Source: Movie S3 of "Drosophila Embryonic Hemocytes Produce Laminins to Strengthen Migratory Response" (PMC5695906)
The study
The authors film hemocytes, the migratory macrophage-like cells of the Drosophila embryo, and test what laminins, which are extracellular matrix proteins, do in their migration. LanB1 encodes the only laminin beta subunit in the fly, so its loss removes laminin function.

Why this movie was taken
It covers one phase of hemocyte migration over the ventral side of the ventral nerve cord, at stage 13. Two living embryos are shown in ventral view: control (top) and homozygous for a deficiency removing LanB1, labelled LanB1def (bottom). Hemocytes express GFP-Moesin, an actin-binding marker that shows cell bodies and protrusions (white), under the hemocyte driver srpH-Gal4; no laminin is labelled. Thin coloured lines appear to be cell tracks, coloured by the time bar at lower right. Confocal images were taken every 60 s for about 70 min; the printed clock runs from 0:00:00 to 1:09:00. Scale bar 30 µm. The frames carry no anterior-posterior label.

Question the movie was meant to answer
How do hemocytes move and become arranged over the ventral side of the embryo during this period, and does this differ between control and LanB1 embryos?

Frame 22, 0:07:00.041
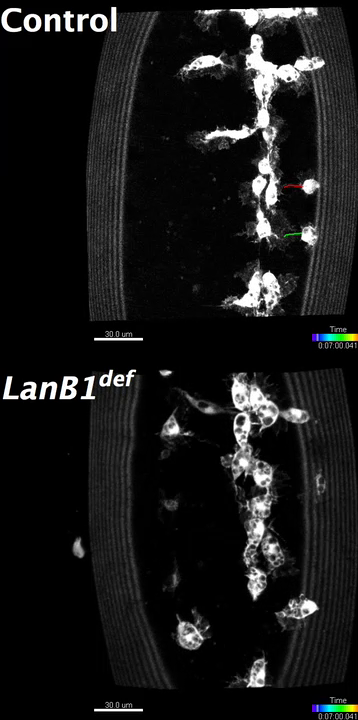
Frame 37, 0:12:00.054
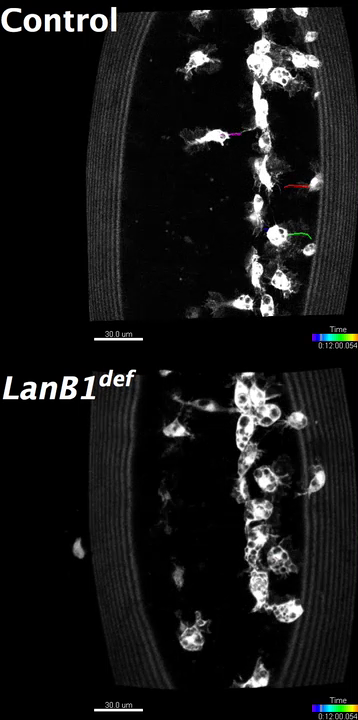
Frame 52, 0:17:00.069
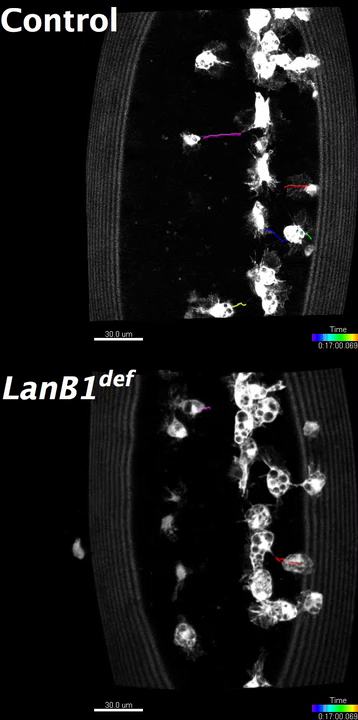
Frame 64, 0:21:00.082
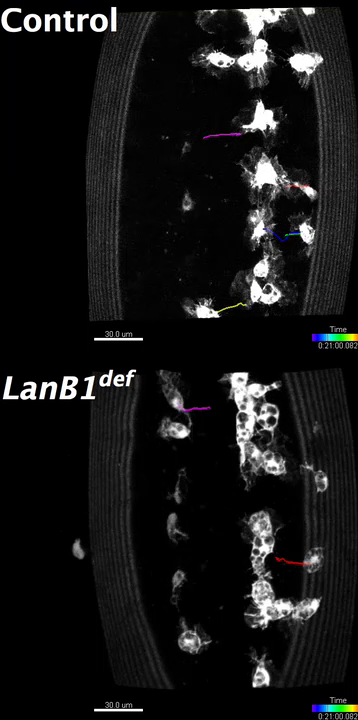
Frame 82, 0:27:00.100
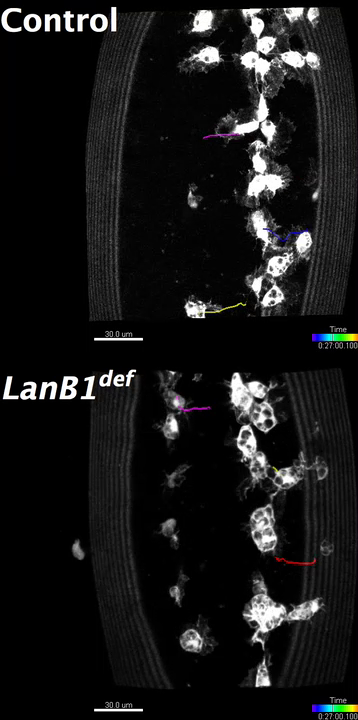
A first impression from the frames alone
Successive hemocytes leave the midline at the same few axial levels, as if along lanes. Frames: the first leaver in the lower half (frames 12-37) is followed from the same level by a second cell (frames 36-52). The other early leaver (frames 22-48) is followed at its level by the cell crossing at frames 148-160. On the opposite flank, the tethered leaver (frames 36-60) is followed along nearly the same line by the later rod-shaped cell (frames 82-142). A fourth level near the lower end has exits on both sides (frames 48-60, 95-113 and 172-190). The levels are about 30-45 µm apart by the scale bar. Inference: exit may be channelled by segmental matrix, nerve cord topography or a trail left by the first cell, beyond contact repulsion, which alone need not fix positions. Drawn tracks may be a biased selection.

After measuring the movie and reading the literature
Fly blood cells reuse segment-spaced sideways routes
In one control fly embryo, 10 of 12 tracked blood cells moving sideways from the midline shared a level with another cell on the same side, at roughly one-segment spacing, a pattern the authors already call "segmented" migration.

Three tests the claim needs could not be run: complete tracking in several embryos, a segment marker, and removal of the first leaver. I also did not track the exits the authors left undrawn. What follows concerns one control embryo.

Hemocytes first line up along the ventral midline and then move sideways. Of the 12 tracks drawn in the control, 10 share a level with another cell on the same side: 8 of 8 on the right, at three levels, and 2 of 4 on the left. Same-side paths lie 3.5 µm from their nearest neighbour, against about 11.5 µm if placed at random or where midline cells sat (p=0.002-0.006). The best period is 34-35 µm. Untracked signal beside the midline shows matching right-flank bands whose halves agree (r=0.62, p=0.035).

Several measurements pull the other way. At three of the four re-used levels the first cell had already left at frame 1. Near-midline ends of right-side pairs differ by up to 9 µm, and with those ends p rises to 0.013-0.021. The lower-left pair is 17 µm apart. The midline file is as persistent as the right flank (0.73), the left flank is weak (0.32), and one cell crosses between levels. So paths recur, but exact exit points are less fixed than the first reader suggested.

The cause is untested. The spacing fits one level per segment. In Movie S2 a control embryo has channels through the nerve cord mostly 26-33 µm apart, with hemocytes at their feet, and PMC5714436 calls such channels segmentally spaced. I infer that cord architecture arranges midline cells and routes together. Midline clusters match the flank bands with a 6-9 µm offset, so clustering plus contact repulsion may suffice.

A trail from the first cell fits the paper's laminin streaks. The one LanB1 embryo still has persistent right-flank levels (71% of late signal in early lanes, 27% expected), but lingering cells could give this, only 2 of 5 tracks share a level, that level is not an early lane, and the left flank shows nothing. This weakly disfavours a laminin trail and leaves collagen trails open.

The core is known. The source text says "segmented" and Supplemental Figure 3A plots these tracks. Wood et al. 2006, which it credits, I could not open. What remains is a count, a comparison with midline positions and a hint from one mutant embryo, so interest is low.

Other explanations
1. Segmental clustering of midline cells plus contact repulsion alone: 25%. For: offset profile match r=0.58, midline at least as persistent as flank, simulated repulsion reproduces lateral migration (PMC4194352). Against: track repeats are tighter than draws from midline signal (p=0.004-0.02), but with 12 chosen tracks.
2. Matrix trail left by a first cell: 12% as main cause. For: laminin streaks around laterally migrating hemocytes; collagen IV left by laterally moving hemocytes. Against a laminin trail only: in the one LanB1def embryo, early right lanes (417, 477, 609) hold 71% of late signal, against 27% if uniform and 34% for the midline; half-movie r=0.67, p=0.039. Weakness: cells that simply linger would give this too. The level shared by 2 of 5 drawn mutant tracks (553, 562) is not among those early lanes, left-flank r is -0.05, and gaps are uneven, 51 and 33 µm.
3. Chance or track selection: 8%. Against: unselected flank kymographs show bands. For: author-chosen tracks, one embryo, modest p values. Triple-held frames cannot create the bands.

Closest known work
Nearest: PMC5695906 (source; opened). Same: segmented lateral migration and a plot of these tracks. Differs: no count of level re-use. Left as new: 10 of 12 tracks repeat a level, a null against midline positions, and weak evidence of levels in one LanB1def embryo.
PMC5714436 (opened): segmentally spaced dorsoventral channels with collagen IV, collagen left by hemocytes leaving the midline; no exit-level count in passages read.
PMC4194352 (opened): review of right-angle migration, Pvf timing and contact inhibition; no fixed exit levels in passages read.
PMC7428013 (opened): macrophages in midline pores; no lateral lanes in passages read.
PMC4398973 (opened): repulsion mechanics; nothing on exit levels in passages read.
Wood et al. 2006, the cited source for segmented migration, was not found by search and not opened, so it may already hold the rest.

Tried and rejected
Chance and midline-position nulls for the 12 control tracks: disfavoured, p=0.001-0.02, small sample. Track selection as the whole story: disfavoured by unselected kymographs. Laminin trail as necessary: disfavoured weakly by one LanB1def embryo. Flank more persistent than midline: not supported in control (0.62 versus 0.73). Left flank as support: weak. Stage-15 movies and close-ups cannot test lanes.

